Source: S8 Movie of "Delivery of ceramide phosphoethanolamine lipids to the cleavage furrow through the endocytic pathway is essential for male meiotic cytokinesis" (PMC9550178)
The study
The authors examine Drosophila males lacking the enzyme that makes ceramide phosphoethanolamine (cpes mutants). They film living spermatocyte cysts, released from dissected testes into culture medium, to study how spindle, contractile ring and membrane lipids behave in meiotic division.

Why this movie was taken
It is the control for matching mutant and rescue movies. An intact control cyst (16 interconnected spermatocytes wrapped by two somatic cyst cells) is filmed around meiosis I cytokinesis. Green: tGPH, the GFP-tagged PH domain of Step (Steppke), a reporter that binds PI(3,4,5)P3 at the plasma membrane. Red (looks orange-yellow here): Feo-mCherry, a microtubule cross-linking protein used as a central spindle marker; the methods say it is nuclear in interphase cells. Single panel, apparently a 3D rendering of a spinning disk confocal z stack (about 80 slices, 0.5 µm each), one time point every 2 min; printed clock 0 to about 68 min. Scale bar appears to read 10 µm.

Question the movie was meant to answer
Where is the PI(3,4,5)P3 reporter in control spermatocytes during meiosis I, and does its distribution change over time relative to the central spindle marker?

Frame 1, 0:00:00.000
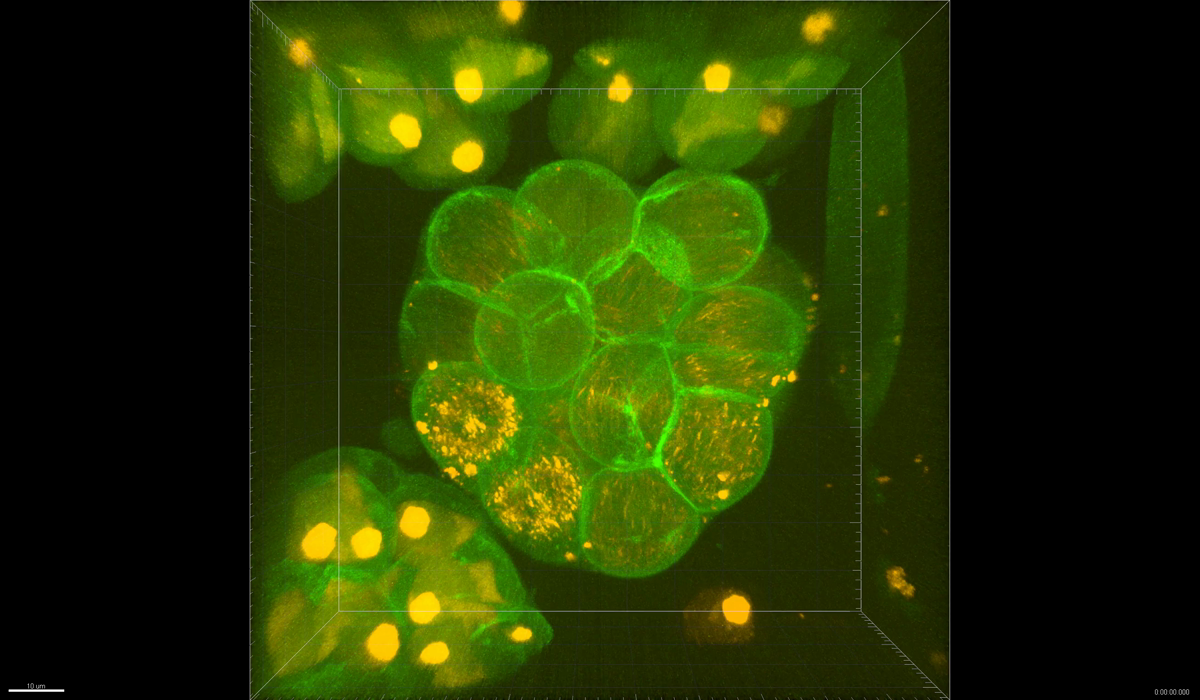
This is a germline cyst: 16 sister spermatocytes joined by cytoplasmic bridges and wrapped by two somatic cyst cells, so they enter meiosis nearly together. Normally each cell separates its homologues, builds a central spindle of overlapping antiparallel microtubules, and constricts an actomyosin ring at its equator. The furrow also needs new membrane and a suitable lipid makeup. tGPH reports PI(3,4,5)P3, while Feo, the fly PRC1 relative, marks where microtubules are being bundled. This control asks whether the lipid stays around the whole cell surface or shifts as the central spindle forms.

The cyst is already in division but not yet cleaving. Its cells are large and rounded without clear furrows, and none has the compact nuclear Feo seen in surrounding, apparently interphase cells. Instead, Feo lies on fine, roughly parallel streaks in many cells, probably spindle microtubules around anaphase onset. Two neighbouring cells carry much denser Feo clusters in a ring with a central group; they are probably slightly ahead, with bundles viewed along the spindle axis. tGPH outlines the whole plasma membrane with no obvious equatorial enrichment. Its brightest lines follow cell contacts, where two membranes adjoin, so brightness there need not mean more PI(3,4,5)P3 per membrane.

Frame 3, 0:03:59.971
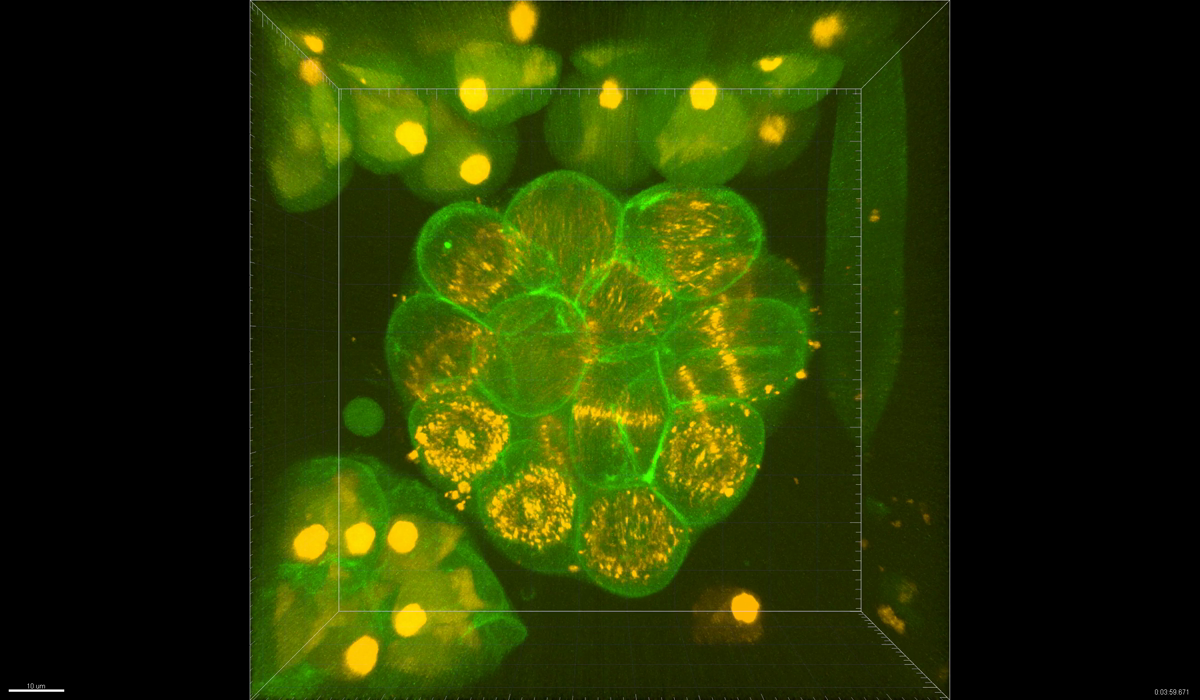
The spermatocytes are now building their central spindles, turning scattered microtubule overlaps into an ordered midzone. In several cells seen from the side, Feo has gathered within about four minutes from fine streaks into a band of short parallel bundles across the cell middle, as expected when antiparallel overlaps are sorted and cross-linked in anaphase. In other systems, falling Cdk1 activity lets PRC1-family proteins do this, probably also the trigger here.

Two more cells beside the early pair now show dense Feo clusters filling a disc, supporting the end-on reading of those rings. Bundles reach close to the cortex as well as the cell interior, so peripheral microtubules could help position the furrow. Neighbours still carry loose streaks, so the cyst is only roughly synchronous, staggered by a few minutes.

tGPH still traces the whole surface, with no clear enrichment or loss beside the Feo bands and no obvious furrow. Midzone assembly therefore precedes any visible PI(3,4,5)P3 redistribution.

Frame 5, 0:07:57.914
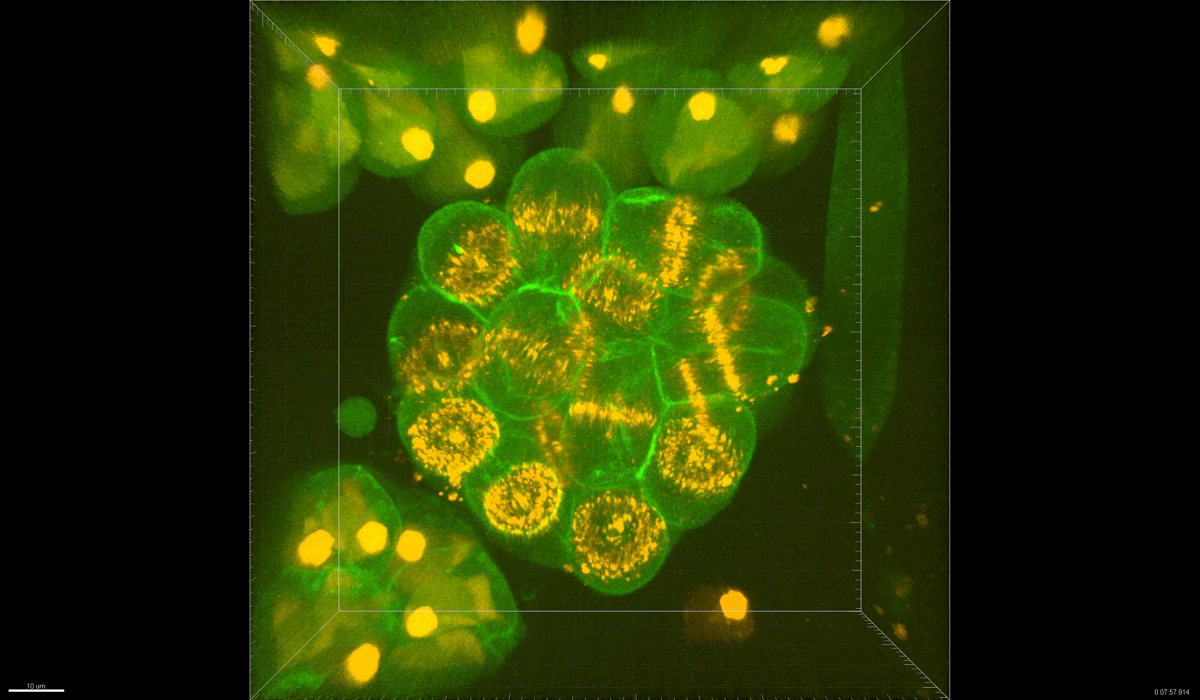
The lagging spermatocytes are catching up, and the cyst is elongating its spindles as midzones assemble. The outermost cell at the cyst's upper edge goes from fine Feo streaks to an equatorial band in about four minutes, becoming longer and narrower along its spindle axis. That fits anaphase B, when overlapping microtubules probably slide apart and drive the poles outward. Its neighbour condenses scattered clusters into a tight band, and a central cell that had almost no Feo clusters now has many.

In the end-on cells, Feo increasingly resolves into an outer ring and a central group separated by a sparser zone. This matches the peripheral and interior central spindle populations described in fly spermatocytes; the peripheral one is linked to furrowing. The most compact ring has shrunk slightly inside its wider cell outline, perhaps the start of constriction, though no deep furrow is clear.

tGPH remains around the whole surface, without clear equatorial enrichment or loss.

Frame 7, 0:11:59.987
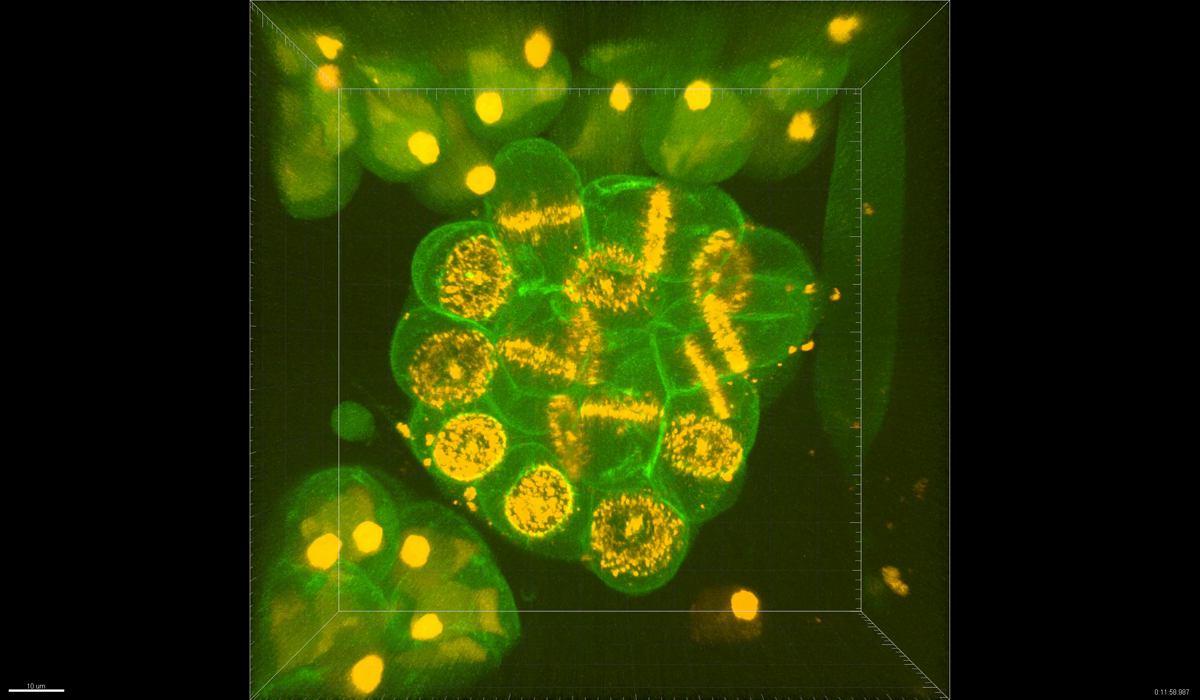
Cytokinesis has begun in the leading spermatocytes: their equators are probably being drawn inward by the actomyosin ring, which is not labelled here. In the two cells at the cyst's lower left, seen end-on, the Feo disc shrinks by roughly 15-20% in diameter over four minutes while the wider cell outline remains around it. This strengthens the earlier hint of constriction. Their Feo clusters crowd together as the disc narrows, fitting peripheral bundles carried inward with the furrow. The largest disc beside them barely shrinks, so furrow onset is staggered too.

Later cells are still assembling midzones. Central cells gather diffuse streaks into tilted bands, and the outermost upper cell tightens its band.

tGPH now forms a fine rim hugging the leading Feo discs, placing the reporter on furrow membrane. That rim is viewed edge-on, which could brighten it, so it does not prove local PI(3,4,5)P3 enrichment; polar membrane and cell contacts remain labelled.

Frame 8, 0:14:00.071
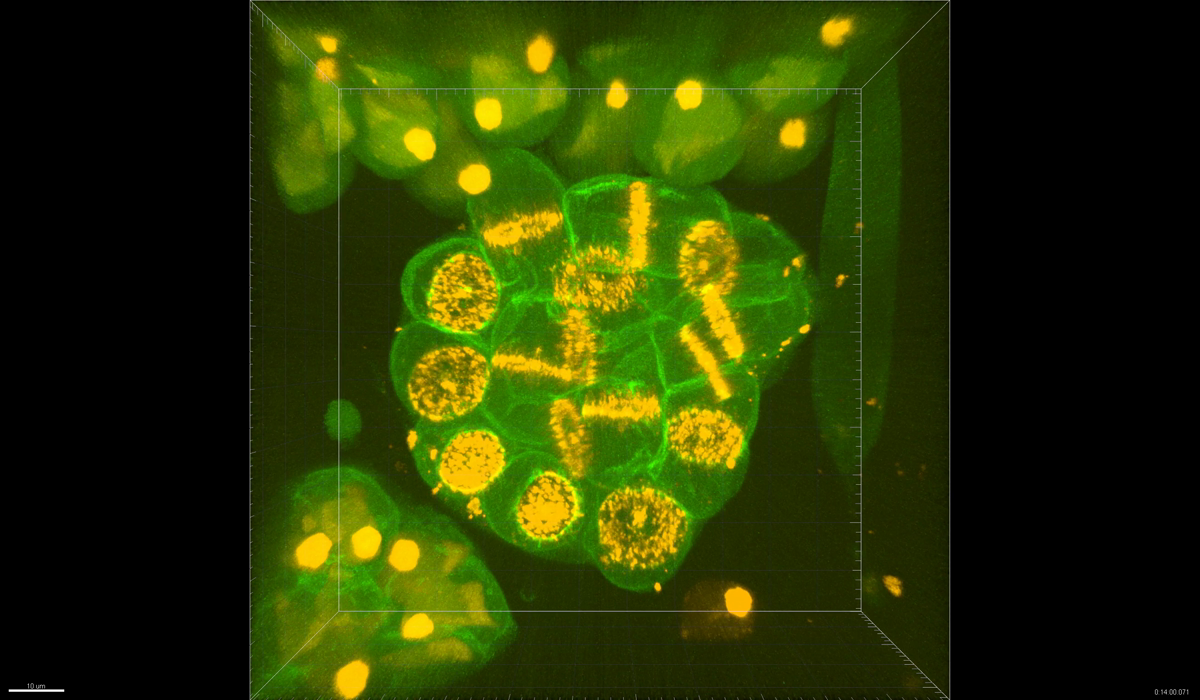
The leading spermatocytes keep constricting, while most of the cyst is still consolidating midzones. In the two lower-left cells, the end-on Feo discs lose roughly another 5-10% of their width in two minutes. In one, the clusters pack so closely that outer ring and central group are becoming hard to tell apart; the contracting equator is probably gathering peripheral bundles against interior ones, as the two populations are known to coalesce when fly spermatocytes start to furrow (PMC8870657). In its neighbour, the lower middle cell, the centre has condensed but a gap still separates it from the peripheral rim, so packing is not yet complete there. The large disc beside them keeps its size and its sparse zone, so it has barely begun to furrow.

Later cells sharpen their overlaps: a central cell's tilted band becomes narrower and cleaner, and its lower neighbour's faint Feo resolves into a tilted ring, consistent with continued cross-linking of antiparallel microtubules.

tGPH still hugs the leading discs, following furrow membrane inward, so PI(3,4,5)P3 is not visibly excluded there. Polar membranes and cell contacts stay labelled, giving no convincing shift toward the equator.

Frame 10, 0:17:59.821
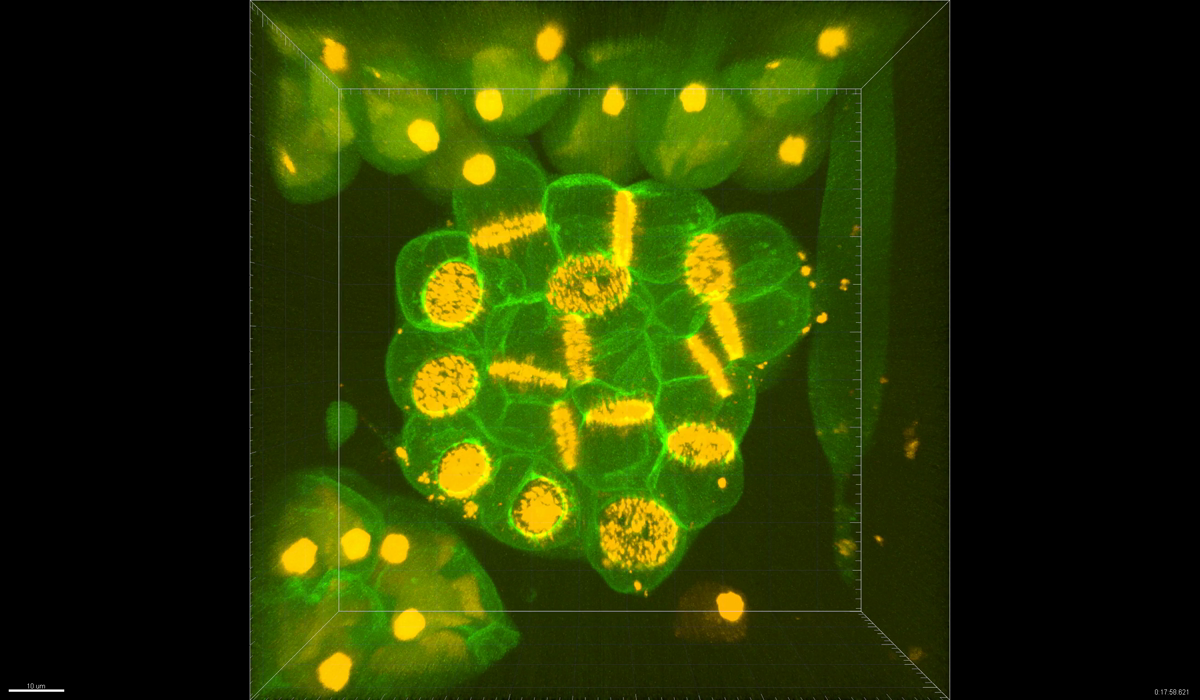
Furrowing has spread from the leaders to most of the cyst, and all 16 spermatocytes now have an ordered midzone. Feo discs in the two left-hand cells above the leaders narrow by about a fifth in four minutes, and the large lower disc, previously stalled, loses about a tenth as its sparse zone fills. Side-view bands also shorten, and the upper cell's outline now dips inward at its band into two lobes: a furrow in profile, supporting constriction as the reason end-on discs shrink.

The leaders continue inward. The lower middle one still has a gap between its peripheral rim and central bundles, while the other is nearly solid, so the two bundle populations come together at different times in different cells.

tGPH now rims the upper-left cell's disc too, and in the lower middle leader the rim is broadening into a slightly frayed collar. Furrow rims are starting to look brighter than the brightest cell contacts, while polar lobes and contacts stay labelled. The PI(3,4,5)P3 reporter thus accompanies the ingressing membrane without visible loss elsewhere. This could be the start of local enrichment, though edge-on viewing could still explain bright rims.

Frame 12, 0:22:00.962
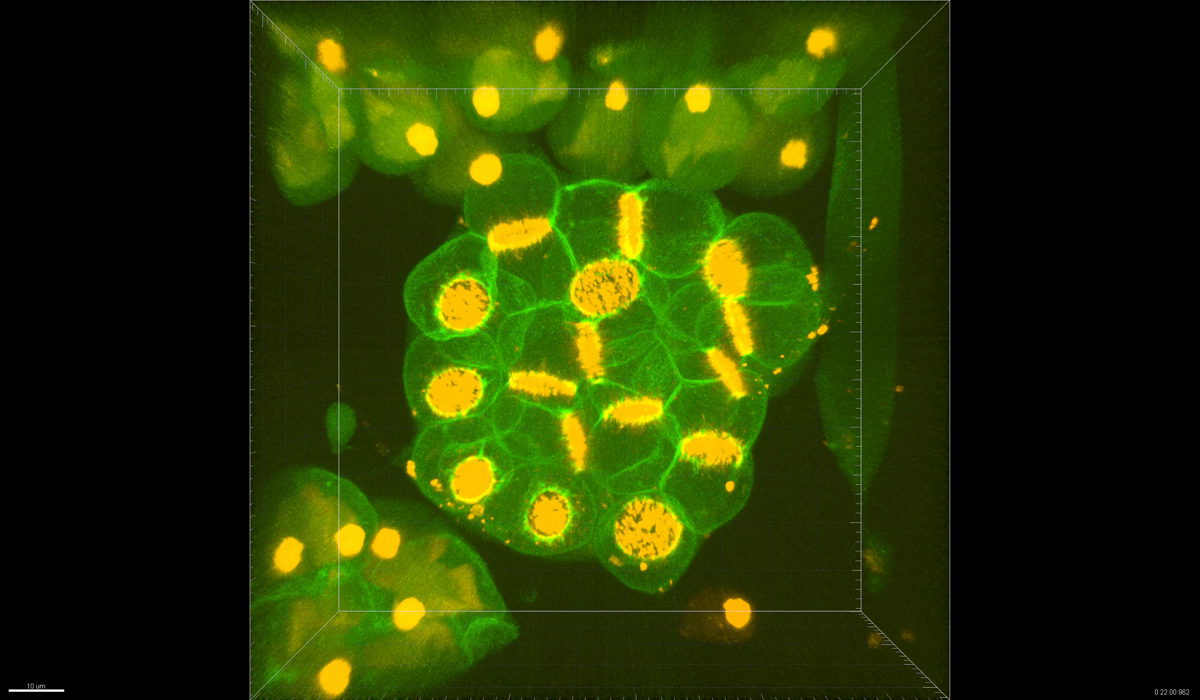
The cyst is now in its most coordinated phase so far, with furrows drawing in across nearly all 16 cells. End-on Feo discs and side-view bands alike lose roughly 10-20% of their width in four minutes. The staggered starts have therefore become parallel constriction, with the leaders still the narrowest.

As each equator narrows, its Feo clusters crowd into a denser plate: sparse zones fill in the large lower and central discs, and side-view bands look more solid. In the lower middle leader the gap between interior bundles and peripheral rim has narrowed but can still be seen. The ring is probably sweeping peripheral bundles inward, though added cross-linking could also raise Feo density.

tGPH follows the furrows, now edging the second left-hand disc, while polar lobes and contacts remain labelled. The brightest furrow membrane is about a tenth brighter than the brightest contacts, and the lower middle leader wears a frayed collar wider than a simple membrane outline. Membrane gathered into the furrow or seen edge-on could account for this, but a modest local rise in PI(3,4,5)P3 is now a fair alternative.

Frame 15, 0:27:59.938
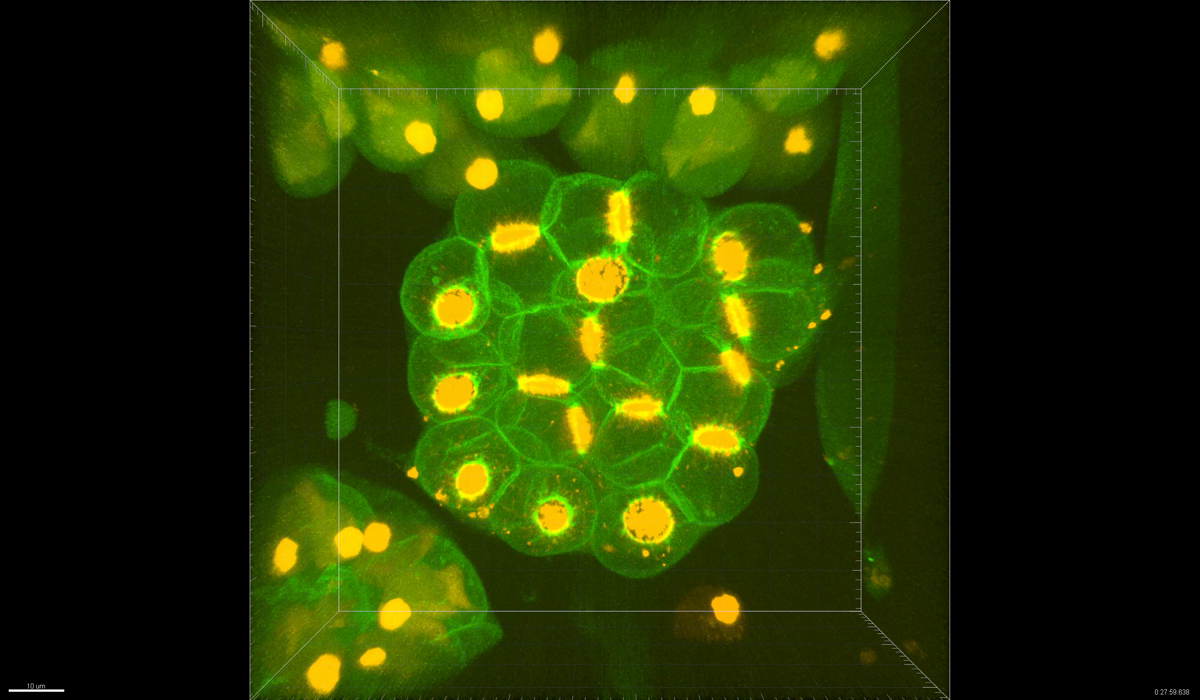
The cyst is still constricting in parallel, and each spermatocyte is being remodelled into two daughter lobes joined by a narrowing waist. End-on Feo discs and side-view bands lose about 20-30% of their width over six minutes, with no clear pause. The large lower disc loses about as many micrometres of diameter as the leaders, roughly 2.5-3, so starting late does not make a cell a slower constrictor. Remaining gaps in the discs mostly close, consistent with the ring packing central spindle bundles together.

Around the waists, the daughters become rounder: the lower cells now have smooth, broad outlines around small discs. Cytoplasm is probably pushed poleward as the equator narrows, with polar cortical tension rounding each lobe. Fine Feo specks scatter through the leaders' cytoplasm, perhaps short microtubule bundles or Feo aggregates.

tGPH forms brighter, ragged collars around several end-on discs, possibly folded or steeply angled furrow membrane. The brightest furrow membrane now exceeds the brightest contacts by a little over a tenth, while poles and contacts stay labelled. PI(3,4,5)P3 thus accompanies furrowing without evident depletion elsewhere, and a modest enrichment at the furrow is likely, whether from the lipid itself or from packed membrane.

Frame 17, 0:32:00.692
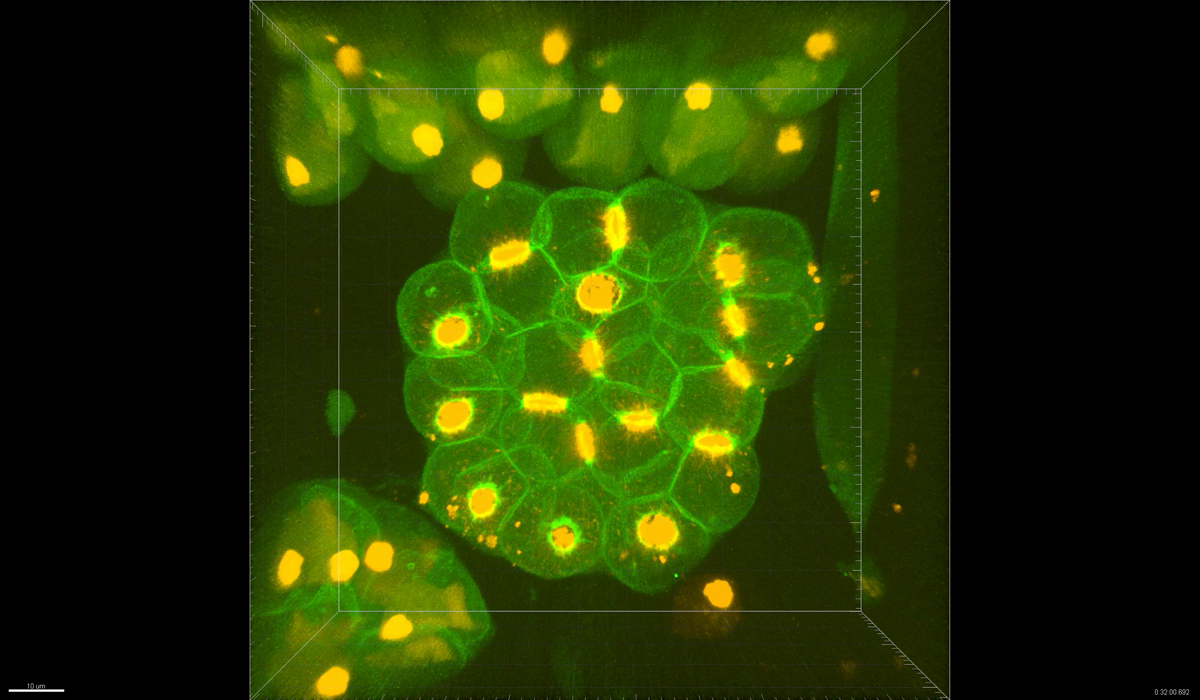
The cyst is still constricting in parallel, now towards narrow intercellular waists. Most midzones, whether seen end-on or from the side, lose roughly 10-20% of their width in four minutes, and the lower middle leader about a quarter; the shrinkage continues through the interval without a clear pause. The large lower disc is now almost solid, while the central disc keeps a few gaps. The lower middle cell remains furthest ahead, its Feo reduced to a small ragged core.

Feo also forms a finer fringe pointing poleward from several bands, and streaks spread through the lower-left leader's cytoplasm. This fits microtubules projecting out of the compacted overlap zone, with Feo on smaller bundles, and makes microtubule bundles likelier than aggregates for those streaks.

tGPH thickens into a collar around the most advanced core and marks the furrow tips at the ends of some side-view bands. The contrast with cell contacts keeps growing while the contacts themselves do not brighten. Membrane converging on a smaller circumference would concentrate the reporter, so local PI(3,4,5)P3 production is possible but not required. Poles and contacts remain labelled.

